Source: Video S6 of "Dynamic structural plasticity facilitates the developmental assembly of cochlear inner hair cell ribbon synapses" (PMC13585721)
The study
The authors film ribbon precursors, the presynaptic scaffold material of cochlear inner hair cells, in short-term organotypic cultures of the organ of Corti from early postnatal mice. They track precursors in 3D, compare their behaviour at different places in the cell, and test the role of presynaptic calcium influx.

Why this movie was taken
It is one of several close-up examples of single precursors near a synapse; no drug is mentioned. Magenta is virally expressed fluorescent RIBEYE (ribbon precursor); cyan is the postsynaptic density (PSD), labelled by a HaloTag ligand on PSD95. Outlined shapes are computer-rendered surfaces over the fluorescence. White marks are not explained; they are probably the tracked precursor position and path. The exact mouse line and RIBEYE tag are not stated for this clip; the matching figure gives P7 plus 1 day in vitro. Single 3D view, scale bar 1 µm. The printed clock runs from about 48 s to 43 min 55 s, probably about 48 s per frame.

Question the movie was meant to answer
How do the position, shape and size of this ribbon precursor, and its relation to the PSD, behave over time?

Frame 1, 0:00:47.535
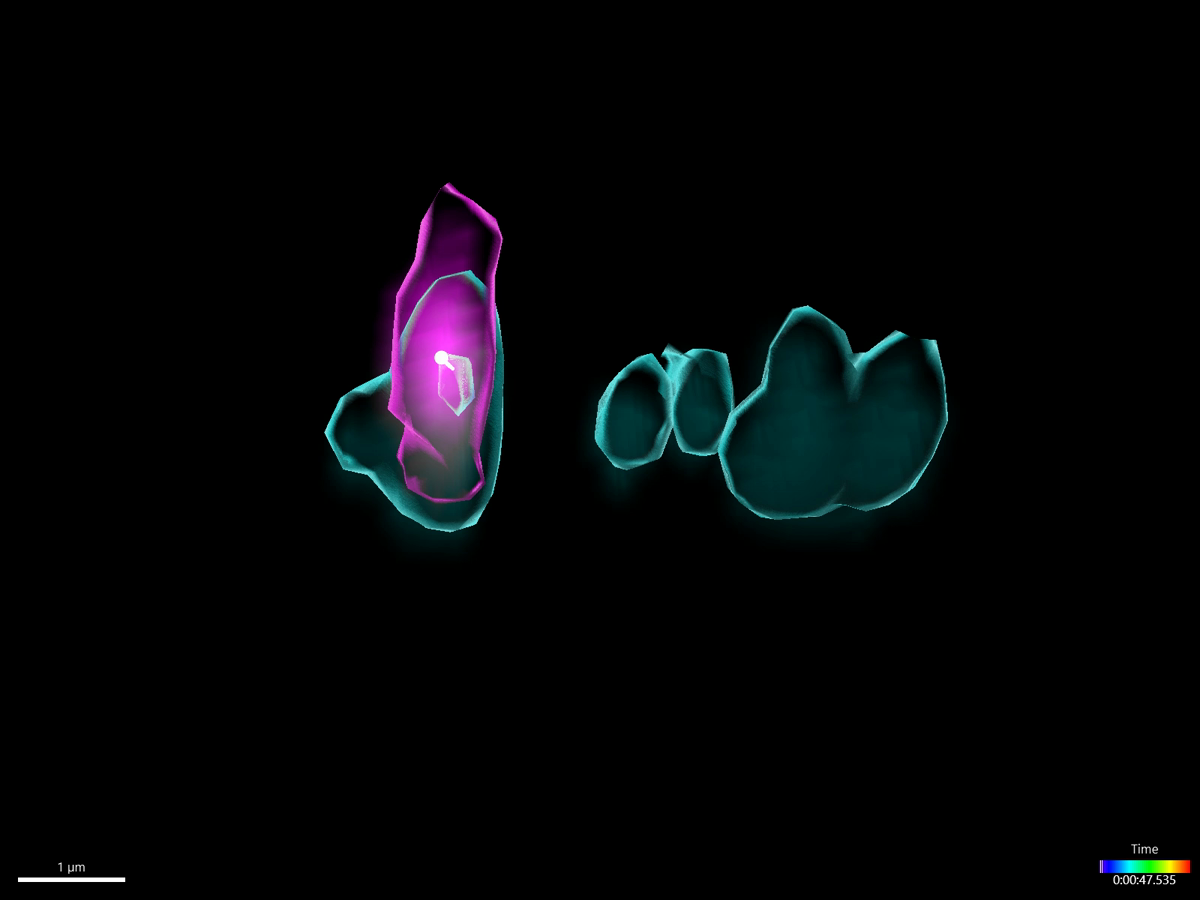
An inner hair cell is assembling an output synapse onto an auditory nerve terminal. RIBEYE, the main ribbon protein, builds a dense scaffold that holds synaptic vesicles near the presynaptic calcium channels. Across the cleft, PSD95 organises the postsynaptic density of the afferent bouton, where glutamate receptors sit. Other work indicates that RIBEYE first condenses into cytosolic precursors, which travel partly along microtubules, fuse with one another and become anchored at active zones, helped by bassoon. Around P7 this consolidation is still under way. The movie asks whether a precursor beside a PSD stays put, and whether it moves, reshapes, gains or loses material over about 44 minutes.

At the start, the precursor is already closely associated with one PSD. Its RIBEYE surface overlaps most of that PSD, the brightest RIBEYE lies within the overlap, and one end extends beyond the PSD's edge. It could be an anchored ribbon with extra material attached, or several precursors too close to resolve. Its roughly 3 µm length is probably exaggerated by optical blur, and projected overlap cannot prove contact, since a membrane and cleft separate the two. The neighbouring PSDs have no rendered RIBEYE partner, though theirs may simply have been left out. One frame cannot distinguish stable anchoring from a passing visit.

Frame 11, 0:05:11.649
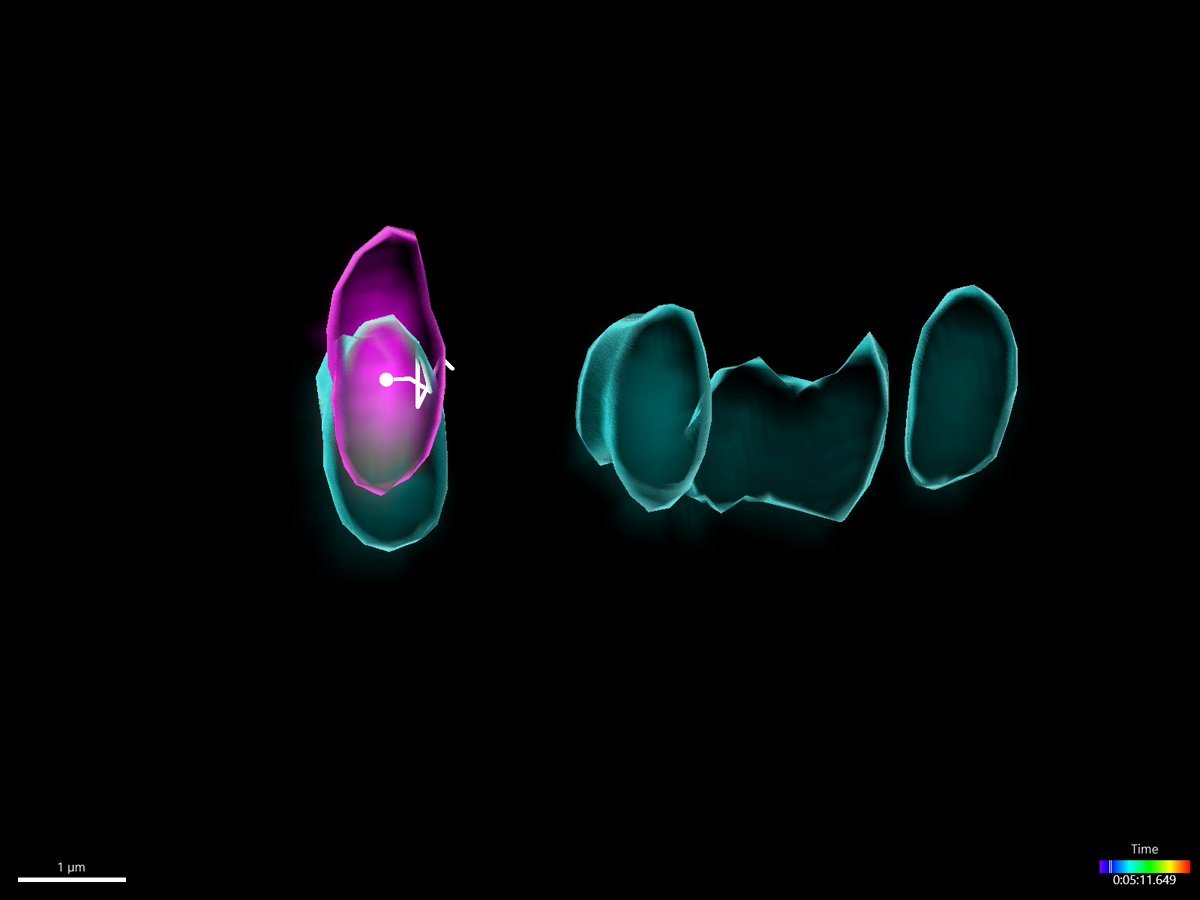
The RIBEYE precursor stays with its PSD but is not rigidly fixed there. Over about four and a half minutes its tracked centre steps back and forth by up to about 0.65 µm between time points, mostly along its long axis, and its path doubles back on itself. This looks like tethered, confined motion, probably jitter on an active-zone or cytoskeletal attachment, rather than directed transport. Some of it may be localisation error from the blurred axis.

In the last step the precursor and PSD shift sideways together by about a quarter of a micrometre, so that movement is probably the synapse or tissue moving, with the pairing preserved. Precursor length swings between roughly 2.3 and 3.2 µm without a trend. This could be a flexible condensate or changing segmentation, but gives no sign of net growth, fusion or fission. One end still projects past the PSD edge. The PSD side lobe comes and goes; the authors' unrendered version of this clip shows another PSD lying close by on that side, so the lobe is probably that neighbour joining the outline, not postsynaptic remodelling.

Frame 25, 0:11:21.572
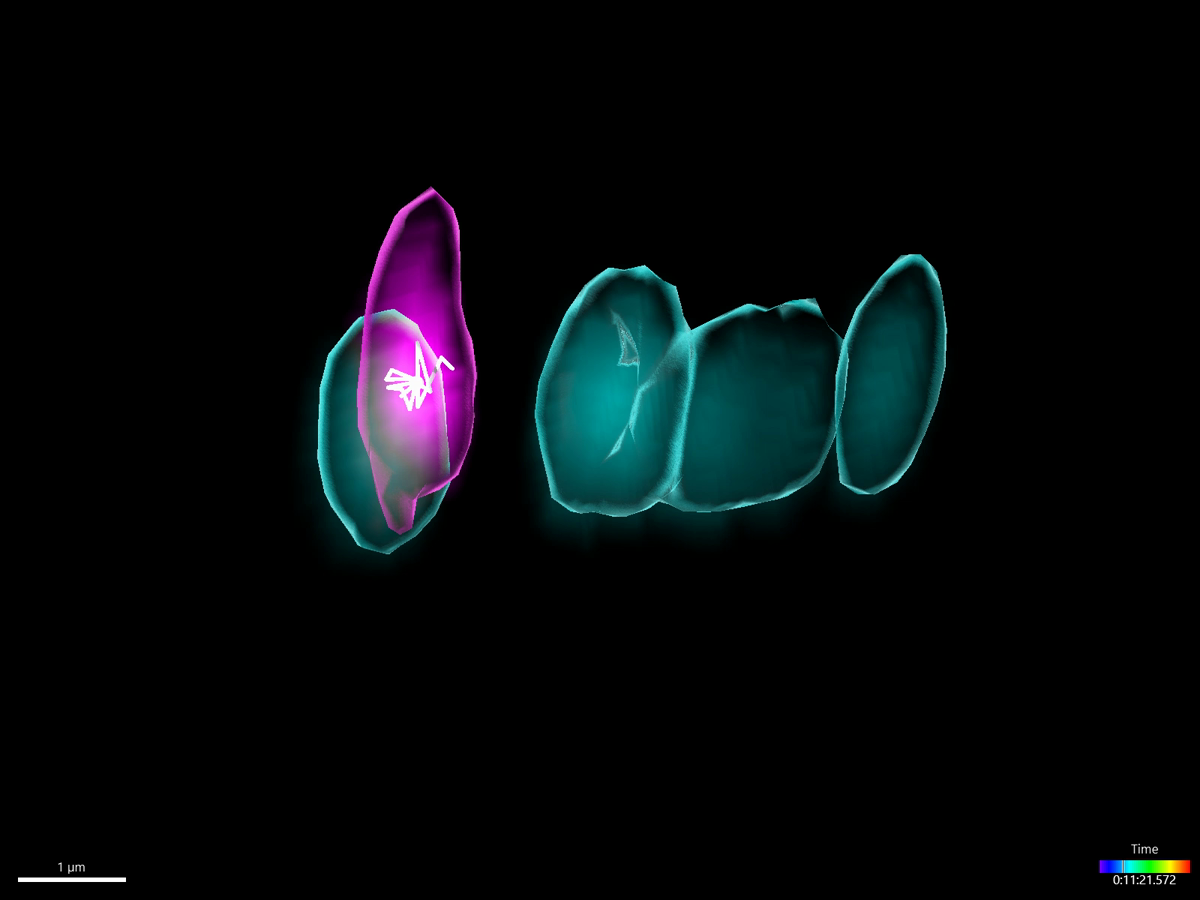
The precursor remains confined near the synapse, but it now shifts sideways relative to its PSD. For most of these six minutes its track keeps retracing a patch roughly 0.6 µm across, which extends the evidence for a tether and argues against sustained transport. In about the last minute, the RIBEYE surface and its brightest core sit some 0.3 µm toward the rendered neighbouring PSDs, so the core lies near the edge of the partner PSD. The two still overlap. Part of this offset comes from the PSD outline moving the opposite way, so the pair does not look like a rigid unit. The ribbon material may be pivoting on a flexible anchor; a small tilt of the synapse, uneven tissue movement, or a partner outline pulled toward the bright PSD beside it could look the same.

Precursor length still fluctuates, about 2.6 to 3.2 µm, without clear fusion or fission. The rendered neighbouring PSDs draw closer to this synapse by roughly half a micrometre. In the unrendered version the bright PSD on the opposite side moves away at the same time, to about 1 µm from the precursor, so the surrounding PSDs shift past this pair rather than gather around it. Movement of boutons or tissue, or a slight rotation, is likelier than PSD95 remodelling.

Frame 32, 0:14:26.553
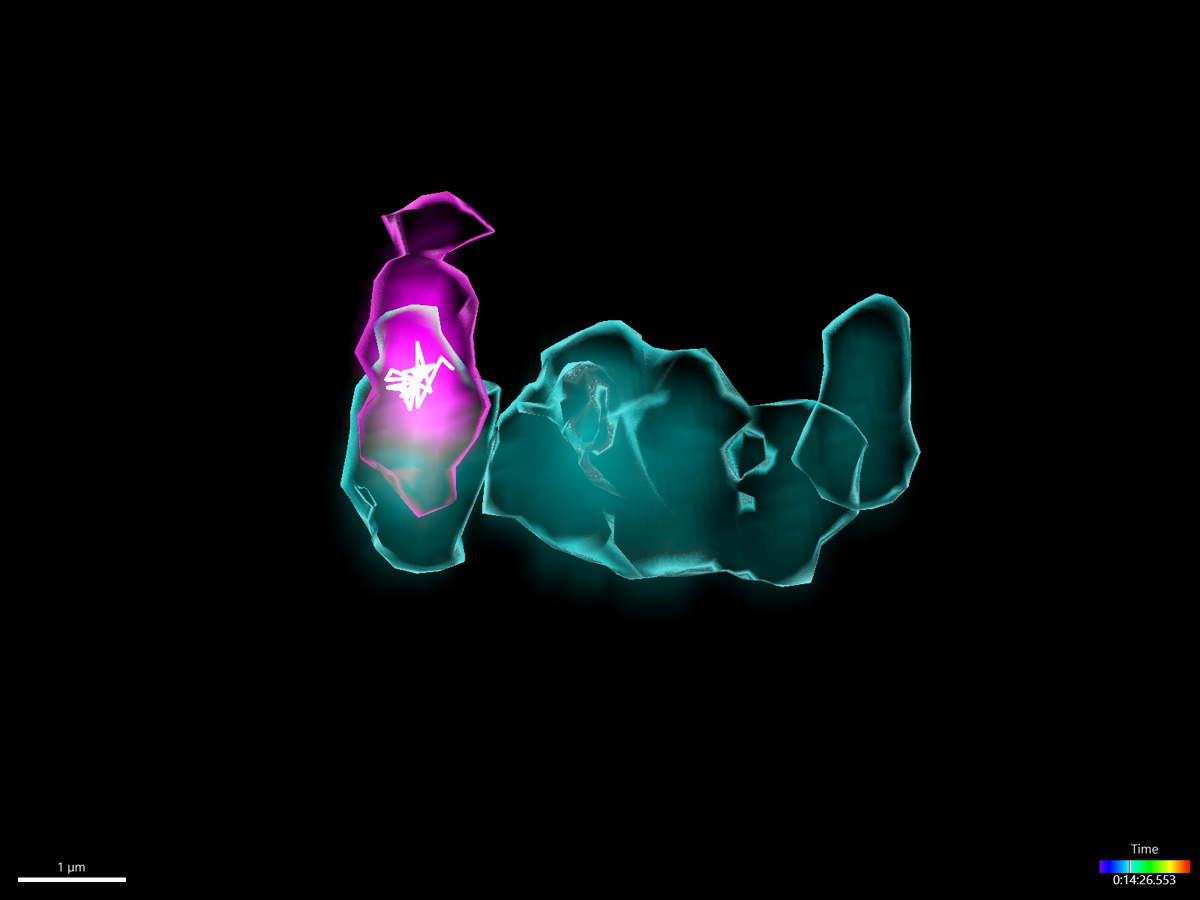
The precursor returns from its sideways excursion and settles back over its PSD, as expected if a flexible tether lets it wander but keeps it at the synapse. Its tracked centre re-enters the patch it covered before, and the RIBEYE core again lies within the PSD outline. The PSD also shifts back under it, so synapse or tissue movement probably contributes to the realignment. At about 13:33 the precursor slides roughly 0.3 µm along its long axis and nearly all of it overlaps the PSD, but by 14:26 one end projects again. That full overlap was therefore a brief excursion, not lasting docking.

The projecting end is now a faint cap joined by a narrow neck. This could be a constriction of loosely attached RIBEYE, but dim signal near the surface threshold is as likely, and nothing has separated. Length, about 2.6 to 3.1 µm, stays within its earlier range. The neighbouring PSD outlines now merge and almost touch this synapse; their raggedness makes a segmentation change likelier than PSD fusion.

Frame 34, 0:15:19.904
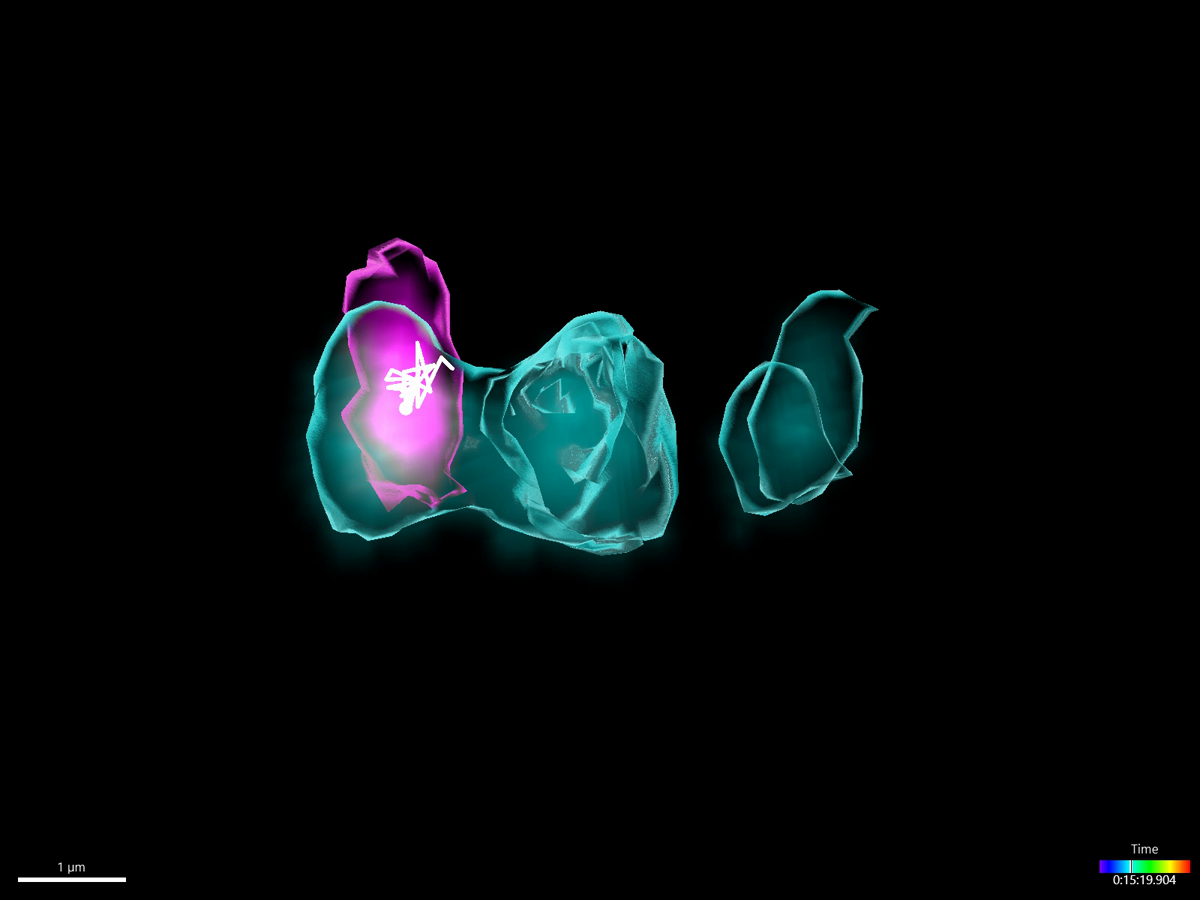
The precursor stays tethered at its synapse and settles deeper over the PSD. Its RIBEYE mass now sits well inside the PSD95 outline, about 0.2 µm further along the long axis than a minute ago, and its tracked centre remains within the patch it has already explored. The projecting end shortens from about 1 to 0.6 µm. The neck has gone and the end is broad again, with no detached fragment, which favours dim signal near the surface threshold over budding or fission. The overall length of about 2.5 µm is close to the lower end of the earlier range, so it does not show loss of material.

The precursor, its PSD and the far PSDs all shift the same way by roughly 0.2 to 0.4 µm, most simply explained by tissue movement. The partner PSD now shares an outline with its neighbour, while the merged group beyond has split apart. Such rapid regrouping across dim gaps is probably segmentation, not PSD fusion or division.

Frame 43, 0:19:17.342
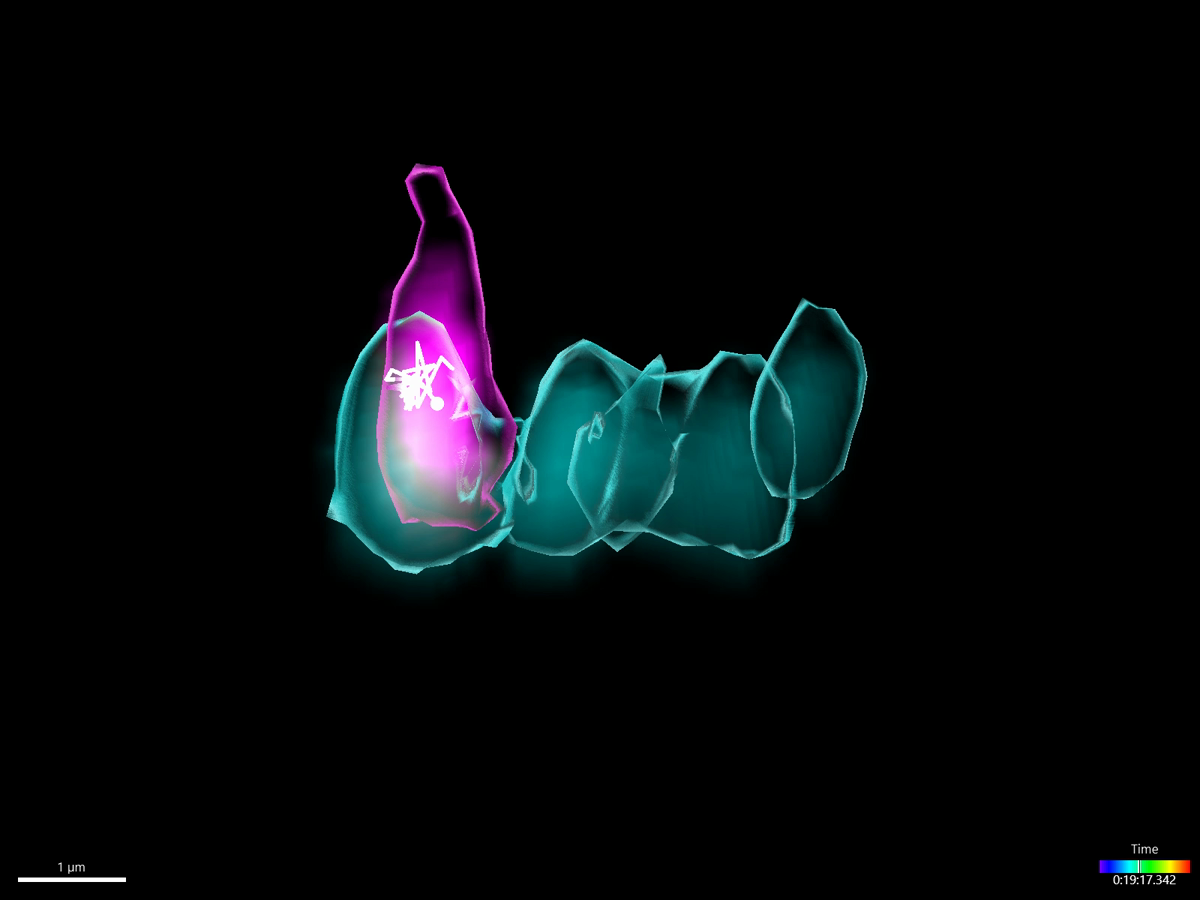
The precursor keeps its main mass at the synapse while its outline sends a thin tip beyond the PSD. The RIBEYE core stays within the partner PSD95 outline, but the rendered free end now reaches about 1.4 µm beyond the PSD, tapering to a dim tip. It did not lengthen steadily: overall length went from 2.5 to about 3.0 µm, fell to 2.7 µm at 17:30, when the precursor was a compact oval, then rose to 3.1 and 3.4 µm. In the unrendered version of the clip the fluorescent body is only about 2.8 µm long at 19:17 and shows almost none of this tip, so the last extension is mostly faint signal enclosed by the surface. It is weak evidence for a real protrusion or for cytoskeletal pulling.

The tracked centre moves only about 0.3 µm, toward the rendered neighbouring PSDs, and the core and PSD shift roughly together, so the body remains tethered. No fragment separates. The neighbouring PSD outlines keep regrouping, as before.

The RIBEYE signal is stronger than in the opening minutes: its displayed total is about half as high again, over a somewhat larger area, while the far PSDs have not brightened in parallel. The precursor may be gaining RIBEYE, perhaps from small sources that are not resolved, but a change in depth or orientation, or the way the display was scaled, could contribute.

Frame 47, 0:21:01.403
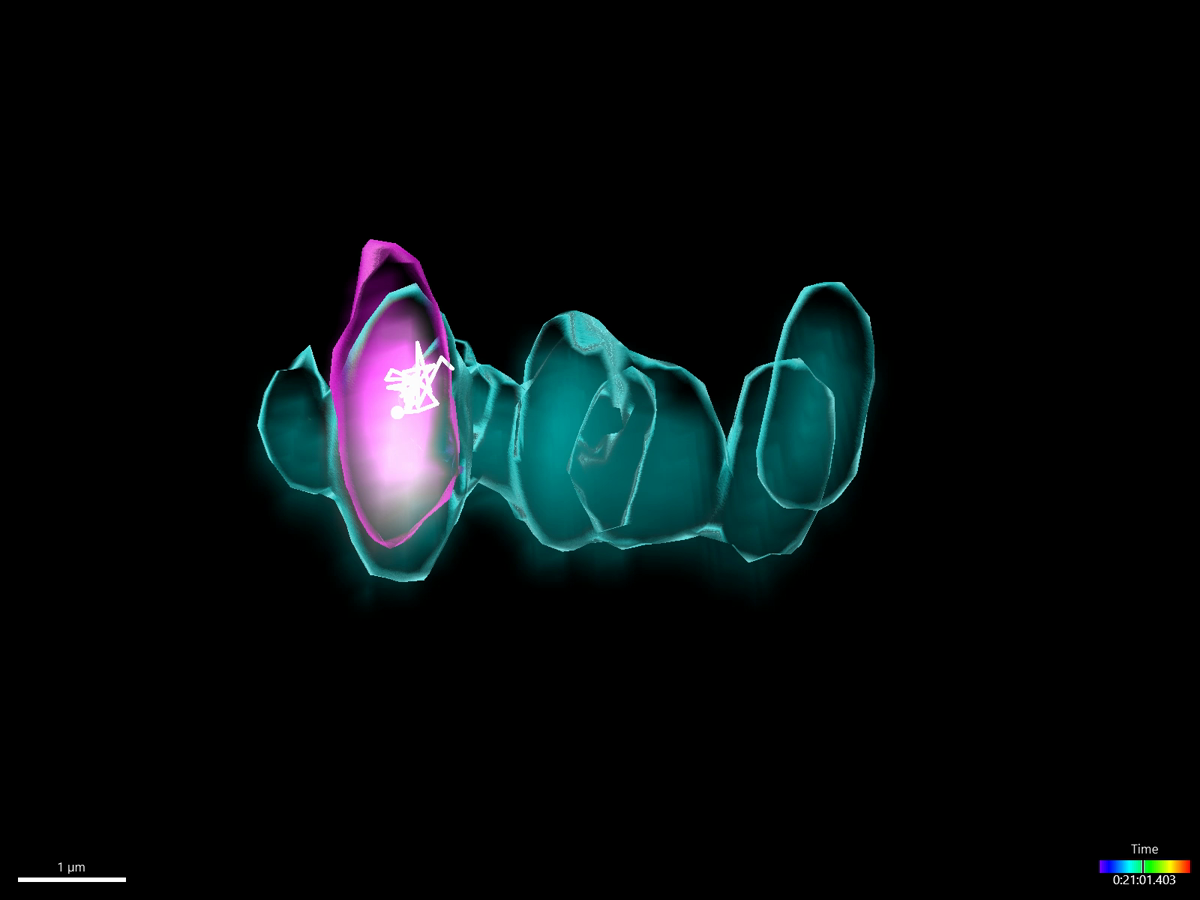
The precursor is again a compact body over its PSD, so the long tip was not the start of departure or fission. Within a minute the rendered RIBEYE end beyond the PSD95 outline shortens from about 1.4 to 0.5 µm, and it stays near 0.4 µm at 21:01. Overall length drops to about 2.8 µm, back within the usual range, with no detached fragment. The unrendered fluorescence shortens far less, by about 0.1 µm, and its free end draws in by only about 0.3 µm. Loss of a dim tip below the surface threshold therefore explains most of the change, with at most a small real recoil.

The tracked centre moves about 0.4 µm away from the rendered neighbouring PSDs, to the edge of its explored patch. The main PSD body shifts partly with it while the farthest PSD hardly moves, so local synapse movement probably contributes. The partner PSD separates from its neighbour, then regains a bridge and a lobe on its other side, again probably segmentation.

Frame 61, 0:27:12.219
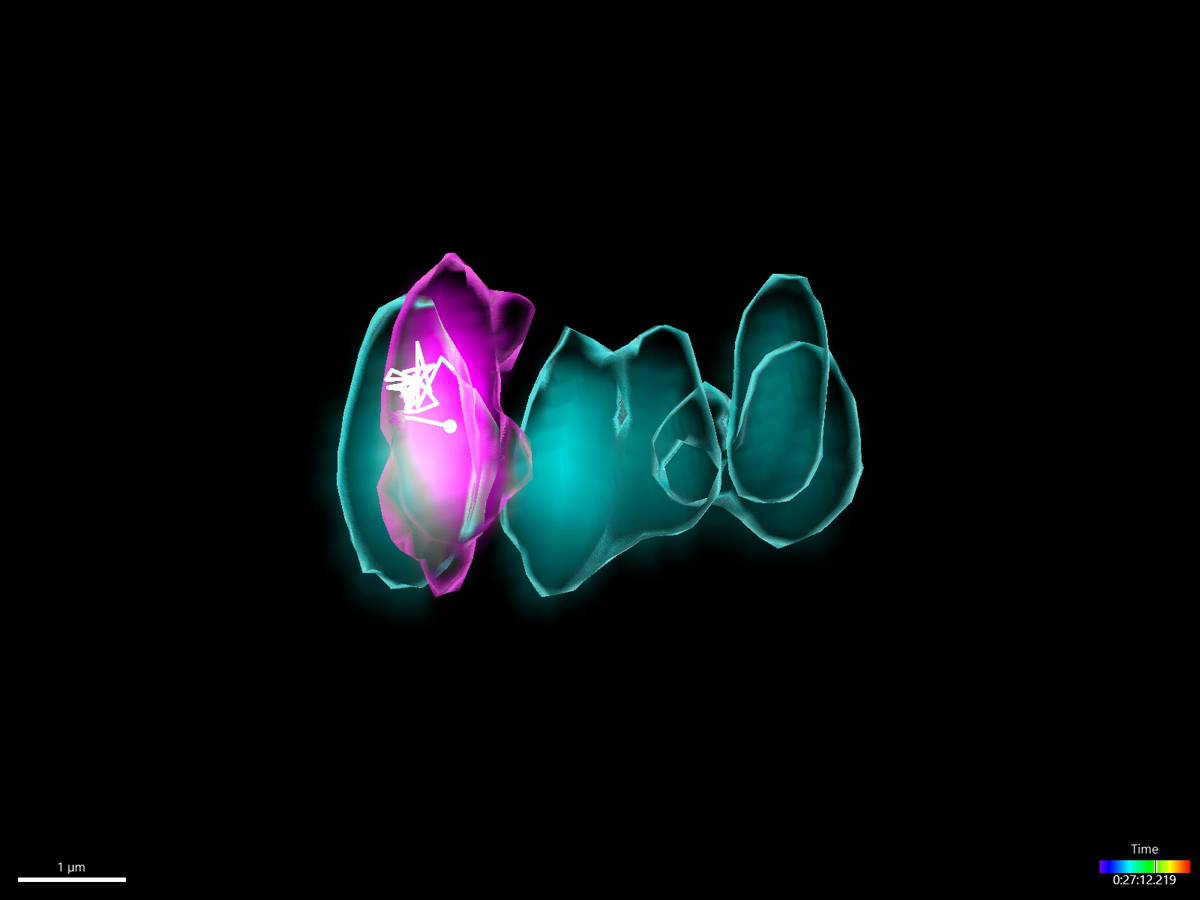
After about four quiet minutes at its PSD, the precursor broadens and then shifts sideways toward the rendered neighbouring synapses. Until 25:25 its tracked centre stays within a few tenths of a micrometre, and at 23:14 its RIBEYE surface lies almost wholly over the PSD, which fits continued tethering. At 22:21 a tiny speck is outlined just beyond the free end; it is gone by 23:14 and does not show in the unrendered fluorescence, so it is not evidence of fission. By 26:18 a lobe has appeared along the flank facing the neighbouring PSDs. By 27:12 the whole body, including its core, has moved roughly 0.5 µm that way, and the partner PSD and its neighbours have moved much less. Tissue drift therefore does not explain most of the shift.

The outline is about 1.4 µm wide, up from about 1.1 µm. The unrendered version shows a faint, separate RIBEYE spot beside this flank at 26:18, where the rendered lobe lies. At 27:12 it is no longer separate and the body bulges on that side. A small precursor may have met the larger one, or a fragment may have loosened and rejoined; RIBEYE spreading or pivoting on a flexible anchor is also possible. One time point of separation cannot prove fusion, and motion during the 3D scan could distort the outline. The precursor still overlaps its PSD, so this is displacement, not detachment.

